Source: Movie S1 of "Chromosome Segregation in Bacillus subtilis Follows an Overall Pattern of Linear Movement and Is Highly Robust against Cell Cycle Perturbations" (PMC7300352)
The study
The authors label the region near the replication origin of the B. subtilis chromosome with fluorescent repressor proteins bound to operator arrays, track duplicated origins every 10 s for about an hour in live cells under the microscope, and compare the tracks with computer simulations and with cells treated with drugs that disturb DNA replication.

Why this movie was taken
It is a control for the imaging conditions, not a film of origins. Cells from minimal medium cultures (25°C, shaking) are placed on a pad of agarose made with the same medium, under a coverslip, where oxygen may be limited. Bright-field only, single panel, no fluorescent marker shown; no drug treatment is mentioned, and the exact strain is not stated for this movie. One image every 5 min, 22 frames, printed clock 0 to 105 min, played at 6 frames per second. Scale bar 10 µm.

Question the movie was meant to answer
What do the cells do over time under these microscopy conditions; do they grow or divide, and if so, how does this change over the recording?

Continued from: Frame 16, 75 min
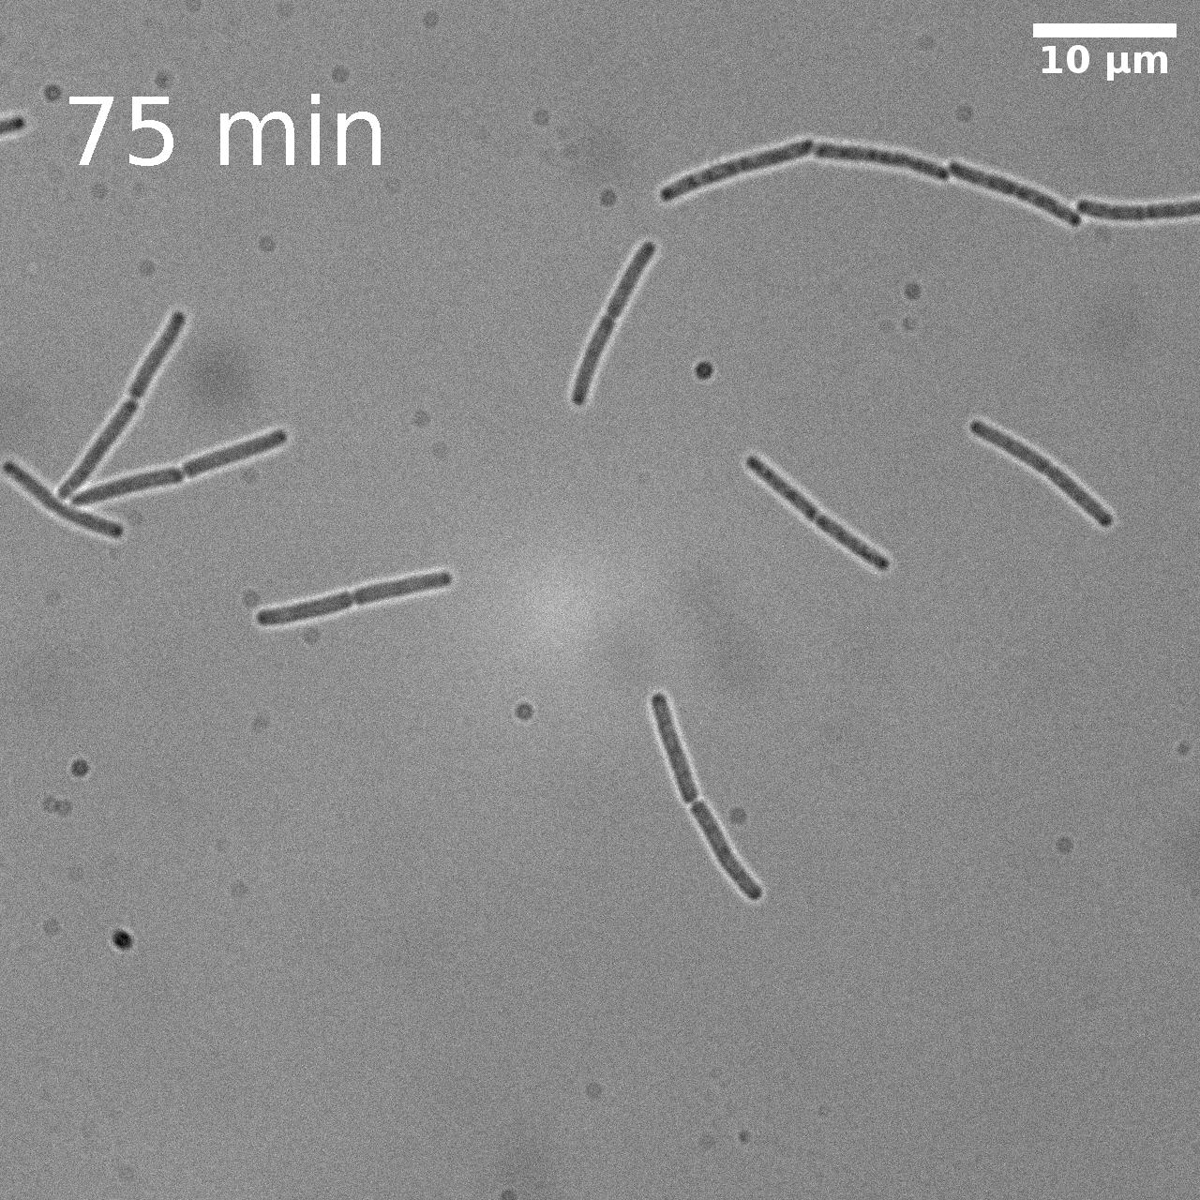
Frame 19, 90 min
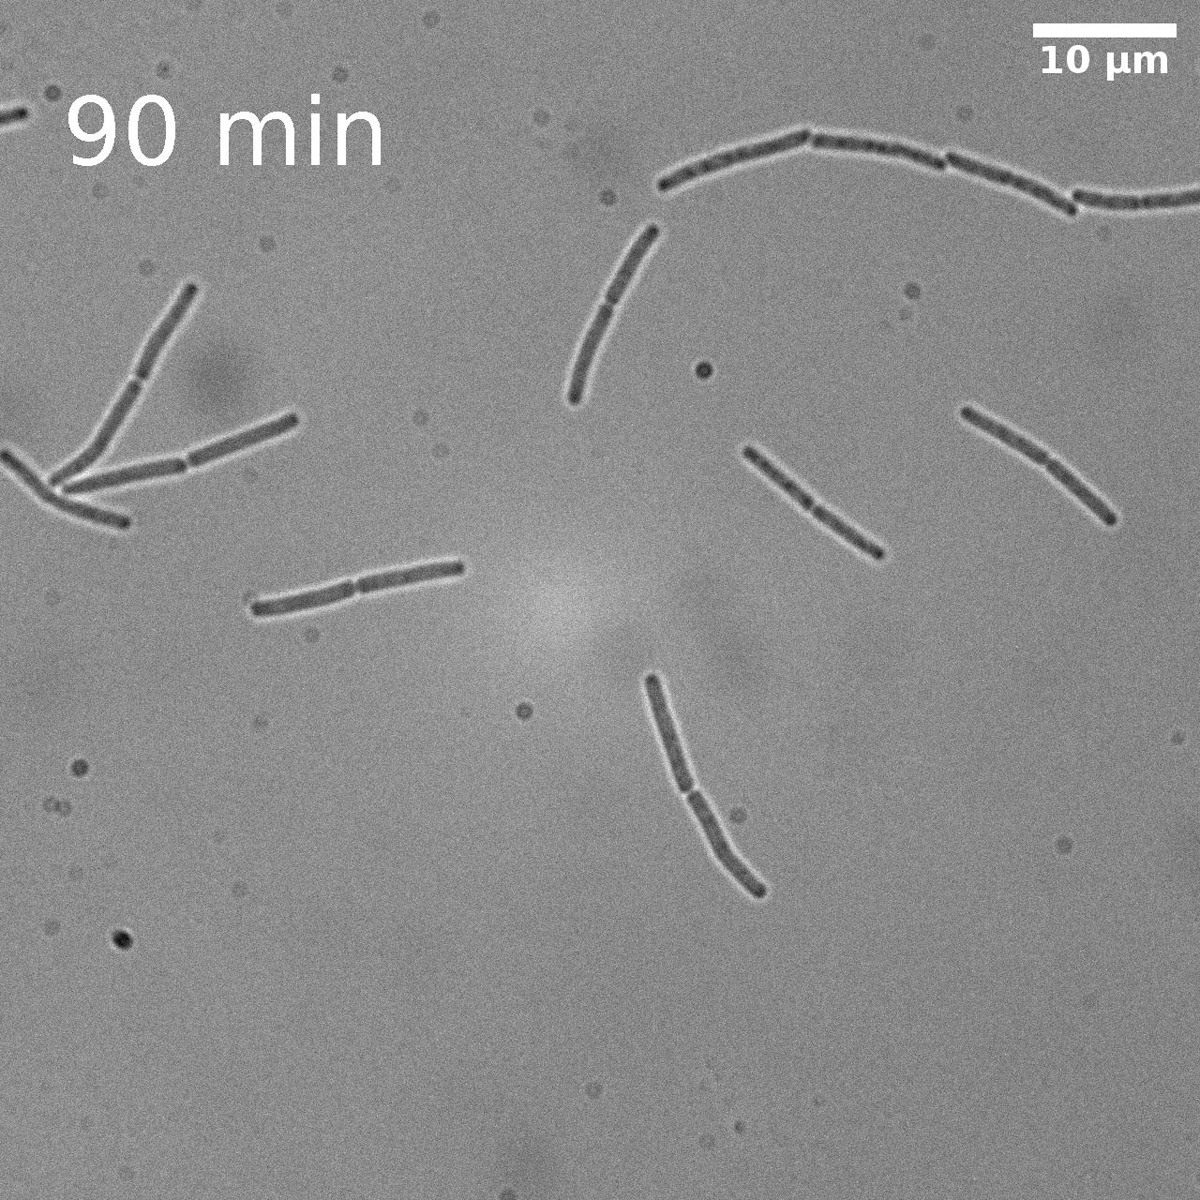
The growing cells keep elongating strongly and are still dividing at 90 min, so neither oxygen nor nutrients visibly limit them yet. Over 15 min, both lone rods and the attached pairs lengthen by roughly 10 to 12% at steady width. That implies a doubling time of about 1.5 to 2 h, at least as fast as at 75 min and clearly faster than in the first half hour. Recovery from transfer to the pad remains a possible explanation.

The lone rod farthest from the chain now has a distinct mid-cell notch where there was only a hint, and the one nearest the chain keeps its break, now deeper. Both have therefore probably built septa during the recording, though closure cannot be seen.

In the cluster, the steeper pair's inner sister progressively bends near the crowded junction. Growth there may push its pole against its neighbours while the agarose resists sliding. Crowding is not required, however, because the lower pair's lower sister also bends further, to about 15°, without neighbours; agarose resistance or surface adhesion probably contributes.

The chain's complete units and central pair still do not measurably lengthen, and no growing sisters part.

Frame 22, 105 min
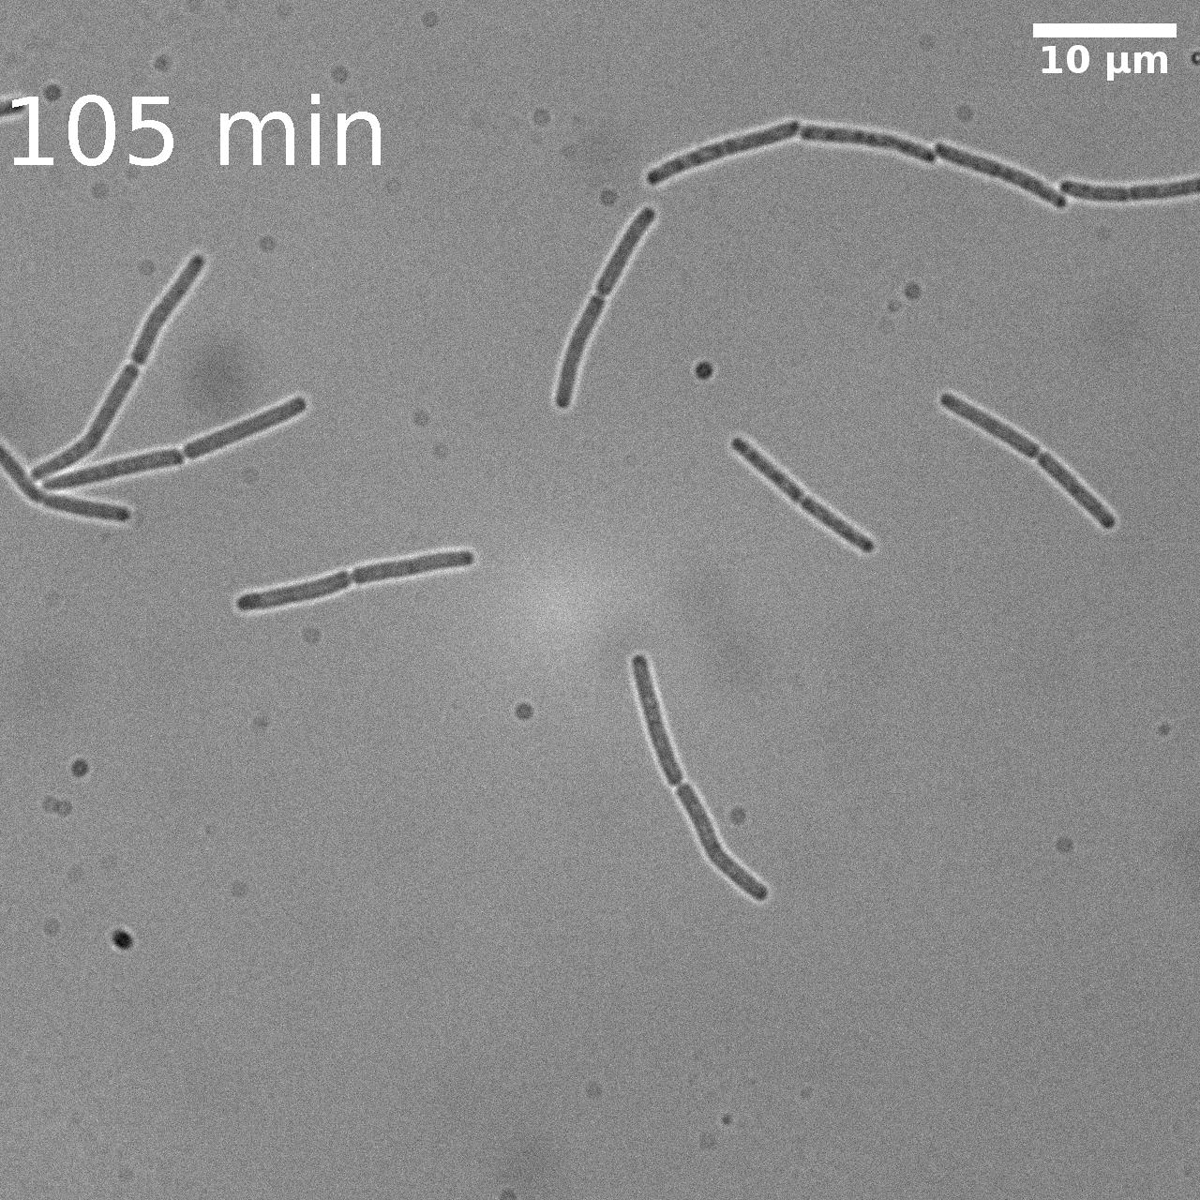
The growing cells keep elongating and dividing to the end, so wall synthesis shows no oxygen- or nutrient-imposed slowdown at 105 min. Over 15 min the lone rods and attached pairs lengthen by roughly 10 to 14% at steady width, much as in the previous interval. The doubling time remains about 1.5 to 2 h, faster than early on, consistent with recovery from transfer.

The cluster's single rod, now partly outside the field, develops a notch at its bend, probably a septum, though stress at the bend could contribute. Both lone rods' mid-cell divisions deepen, as does the neighbouring pair's cleft. No growing sisters part, as expected if autolysins lag behind septation.

The steeper pair's inner sister bends further, to about 30°, and its outer sister and the lower pair's lower sister sharpen their kinks in open agarose. Growing rods are probably buckling against agarose resistance or adhesion, with or without crowding.

The chain's complete units and the central pair stay intact without measurable growth. The facing poles of the chain's third and fourth units now lie about 1 µm out of line, roughly a cell width, so at most a partial link remains. The pad thus supports growth and probably septation in most visible cells, but not all.

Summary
*Bacillus subtilis* rods lengthen by inserting peptidoglycan into the side wall under turgor. They divide by building a septum, which autolysins must later split before sisters part; in this species the two steps are separated in time (PMC6813450). At 0 min the population holds single rods, attached sister pairs and a chain. The lone rods, the clustered cells, and the lower and neighbouring pairs elongate throughout at nearly constant width. Growth is slow over the first 40 min, with a doubling time of roughly 3.5 to 5 h. It is clearly faster from 65 to 105 min, at about 1.5 to 2 h. The growing units that stay in view finish at about 1.6 to 1.8 times their starting length.

The neighbouring pair's faint mid-cell notch deepens gradually throughout. The lone rod nearest the chain gains a mid-cell break by 65 to 75 min, the other lone rod a notch by 90 min, and the cluster's single rod one by about 95 min. All are probably new septa, or older ones being split. No growing sisters separate. The chain's three complete units and the central pair do not measurably lengthen, yet stay intact. The facing poles of the chain's third and fourth units slide sideways from about 0.3 to 1 µm out of line, so their link is at most partial.

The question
The movie answers the growth question clearly and the division question partly. Comparing 0, 40, 65 and 105 min shows that many cells grow under the coverslip and that their growth speeds up, so any oxygen shortage does not halt them. A substantial minority, the central pair and the chain's complete units, does not grow, so the conditions do not guarantee growth for every cell. New mid-cell constrictions in the lone rods at 90 and 105 min make continued division likely. Without a membrane marker, septum closure cannot be confirmed, and no growing sisters separate. Because growth is slowest early, an hour of origin tracking could span changing growth rates.

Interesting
1. Growing and non-growing cells lie micrometres apart. Damage or physiological arrest is possible; in other work, competent *B. subtilis* cells returned to better conditions withhold elongation and division for more than 90 min while non-competent cells resume growth (PMC4474612), long enough to cover most of this recording. The difference is certain, its cause unknown. Membrane-potential and permeability dyes, plus a competence reporter and a longer recording, could separate these.

2. Growth accelerates after a slow start, probably as cells recover from transfer, cooling or a medium change; warming on the stage could also contribute. I am confident of the acceleration but not its cause. Logging stage temperature and varying the wait on the pad before imaging would test this.

3. Growing cells bend as they speed up. The lower pair's isolated lower sister is straight until about 50 min and kinks by about 20° at 105 min; the steeper pair's inner sister reaches about 30°, and its outer sister also kinks late. These kinks could be buckling of cells held at their ends by the pad, or bending at weak sites where septa are starting. The kinks are clear; a link to division is a guess. A membrane dye, FtsZ-GFP and pads of different stiffness would distinguish these explanations.

4. The chain's poles slide past each other although its visible units do not grow. Growth of chain cells beyond the field could be pushing them, which is a guess; a wider field and a wall stain would show whether the pole-to-pole link is still intact.

